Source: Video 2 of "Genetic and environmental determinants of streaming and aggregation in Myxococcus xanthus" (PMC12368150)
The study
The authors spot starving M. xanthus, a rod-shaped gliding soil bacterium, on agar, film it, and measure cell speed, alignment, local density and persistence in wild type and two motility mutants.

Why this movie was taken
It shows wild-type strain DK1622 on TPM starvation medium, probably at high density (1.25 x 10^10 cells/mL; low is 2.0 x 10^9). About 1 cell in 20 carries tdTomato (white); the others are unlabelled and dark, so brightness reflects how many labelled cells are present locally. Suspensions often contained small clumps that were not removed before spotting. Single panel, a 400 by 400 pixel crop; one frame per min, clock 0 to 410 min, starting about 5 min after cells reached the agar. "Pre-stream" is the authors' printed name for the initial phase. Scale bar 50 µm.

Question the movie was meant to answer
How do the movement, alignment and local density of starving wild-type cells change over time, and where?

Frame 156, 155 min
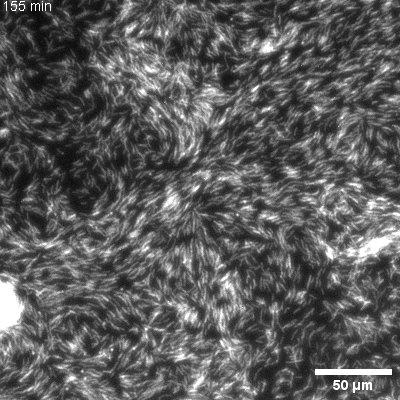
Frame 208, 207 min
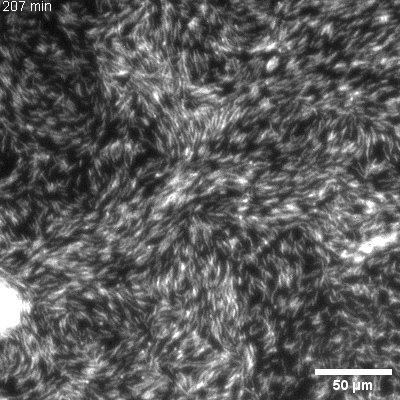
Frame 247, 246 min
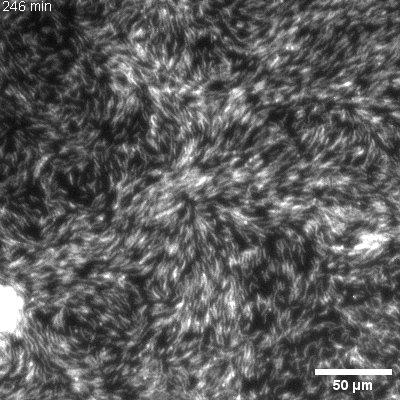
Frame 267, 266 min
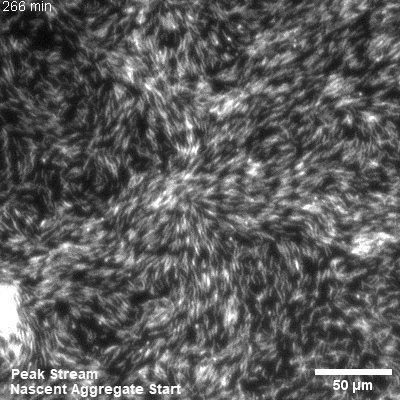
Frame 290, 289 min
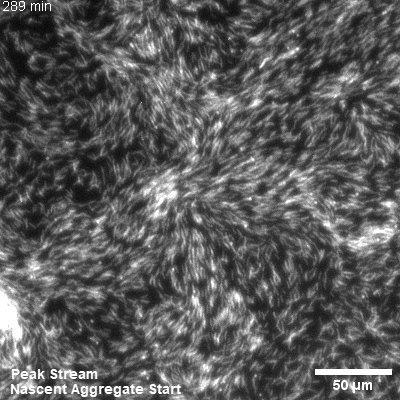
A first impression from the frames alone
A fan (comet-like, +1/2) defect and a Y-shaped (trefoil-like, -1/2) partner appear to sit nearly still together for over two hours. Seen: from about 152-155 min the strand from above meets the oblique band in a Y, while cells arch over and splay from the fan just below. Both remain near the same places through about 269-292 min, although the labelled pattern turns over in minutes. Known: in active nematics +1/2 defects are usually self-propelled, and opposite defects can attract and annihilate. Inference: a fan this stable suggests pinning by the partner, by trails, by underlying layers or by density steps, or near-balanced back-and-forth motion with little net active force. The notes describe the descending strand but not a partner defect. The pair is no longer distinct by about 322 min, when the aggregate covers both sites.

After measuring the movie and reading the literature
An alignment flaw stays put while bacteria stream
In a crowded layer of starving Myxococcus, one comet-shaped flaw in cell alignment stayed within about 7 µm of one spot for two and a half hours while the pattern of labelled cells turned over, but the Y-shaped spot reported as its opposite partner carries no topological charge, and a minority of flaws of both signs last over 100 minutes in each of the six movies measured.

Starving Myxococcus cells packed on agar align like a liquid crystal, and alignment fails at defects: comets (+1/2) and trefoils (-1/2). The first reader saw a comet fan and a Y just above it sitting still together for over two hours.

What fails first: the Y is not the partner. Loops around it, 40 µm above the fan, give no stable charge, and no -1/2 lies within 15 px of it. Strands simply merge there. A real -1/2 sits 65 µm from the fan by a bright patch, was tracked long before the fan, and is weaker: it shows in only 40 of 155 frames after background removal. The two cores move together little. A bound pair is not supported.

What holds: the fan is a +1/2 in 152 of 152 frames, never more than 7.3 µm from its mean place. Cells are not frozen: image correlation drops to about 0.4 in ten minutes while the director changes little. The method recovers still and moving synthetic defects.

It is not alone. Six of six movies hold tracks of 100 min or more, 153 in all, and shuffling time blocks removes all but one in 18 trials. They are a minority: about 8,400 tracks are mostly brief. In five wild-type movies 77 of 119 long tracks stay within 12 µm.

Why still? In those five movies long-lived +1/2 cores show no detectable head-ward drift (334 tracks), and defect numbers fall about fourfold as the layer orders. That fits weak net propulsion with slow relaxation. But a late test speaks against stretching this: short-lived +1/2 in this same movie drift head-first at 0.170 ± 0.037 µm/min (115 tracks); the other four wild-type movies do not show it. Selecting long tracks favours slow defects. The cause is untested: reversals, trails, matrix and layers cannot be seen here. Trail-guided stationary streams and matrix-held comets in muscle sheets are known relatives. Density steps explain it at best in places.

The A+S- movie has more mobile cores and head-ward drift, but it is one low-density movie and no clean contrast.

The movie is Supplementary Video 3, shown as 'Stream Intersection' in Fig. 3G. The authors mention defects at aggregate sites and dismiss them as a predictor; my five-movie test found no consistent link. Figs 2-4 and S3 contain no defect charge, lifetime or motion. The nearest paper, PMC11754464, measures flow around M. xanthus defects; what is left as new is modest: how long and how still the cores sit. Verdict: one real, unusually steady comet, wrong partner, new case of a known kind.

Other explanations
1. Pinning by the partner (about 7%). Against: no charge at the Y; the true -1/2 is 65 µm off; core positions correlate at 0.27 in x and 0.04 in y. For: smoothed x correlation is 0.48, and defects near an opposite charge are slightly steadier in 5 of 5 WT movies (7.5 against 8.5 µm in main; correlations 0.01-0.31), though close neighbours are often brief noise pairs and Video 8 shows the reverse.
2. Density steps or clumps (about 15% for the -1/2, 5% for the fan). For: the -1/2 sits in a bright patch (about 135 against field 90); long -1/2 tracks in Video 4 are on denser ground (1.51 against 1.03), and Video 5 long tracks on steeper gradients. Against: no consistent gradient difference in the other movies; the fan has ordinary brightness until after 300 min.
3. Trail or EPS tracks holding the pattern (about 25% as a main contributor; overlaps the best explanation; untested). For: ECM-held stationary +1/2 in myoblasts. Against or uninformative: trails are not visible; A+S- cores move more (60-min RMS 16.7 µm) but density and cell movement also differ.
4. Survival bias: the fan may be one of the slow tail of a population in which some +1/2 do propel (about 30%; overlaps). For: the short-track drift in the main movie; only 24 of 1,485 tracks there last 100 min. Against: in four other WT movies short tracks show no head-ward drift.
5. Fixed background, smoothing or chance linking (under 5% for the fan). Against: mean-subtraction, synthetic and block-shift controls. The -1/2 fares worse under mean-subtraction.

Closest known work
Nearest: PMC11754464 (opened): ±1/2 defects in M. xanthus, mean flow in the comoving frame of tracked defects, net influx at +1/2, layer formation; nematic-driven mean velocity small next to polarity fluctuations. Same species and defects; its thin layers are nutrient-rich; the passages read give no core lifetime or stationarity. Left as new: core positions and lifetimes over hours in dense starving layers.
PMC4550276 (opened): streams that appear stationary with cells moving inside, and a slime-trail model; no defect cores in passages read.
PMC10019763 (opened): a subset of +1/2 in myoblast sheets is stationary through ECM, and 14 of 15 gave a second layer. Same kind of stationarity, different cells and cause shown.
PMC13594122 (opened): ECM remodelling stabilises defects in myoblasts for the whole experiment.
Copenhagen et al. 2021 (Nat Phys) was not found in the open search; known only as cited.

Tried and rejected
Claim that +1/2 are not self-propelled in this movie: withdrawn for short-lived tracks, which drift head-first at 0.170 ± 0.037 µm/min (n = 115). Partner pinning. Density-gradient pinning. Fixed background (cleared for the fan only). Chance linking. A+S- as a contrast: 0.088 ± 0.025 µm/min over 85 tracks, 0.097 ± 0.043 over 37 and 0.186 ± 0.055 for short ones, but short tracks in the WT main movie drift as fast, so it is not a clean strain difference. Do aggregates start nearer a +1/2? By automatic brightness gain, clearly in 1 of 5 (Video 5, 4% of random sites closer), marginally in Video 6 (8%, where -1/2 was closer still, 2%), not in main (44%); sites not checked by eye. Only 2% of random sites held one charge in at least 90% of sampled frames (5.75% in at least 70%), so the fan is unusual as a place, though not alone.

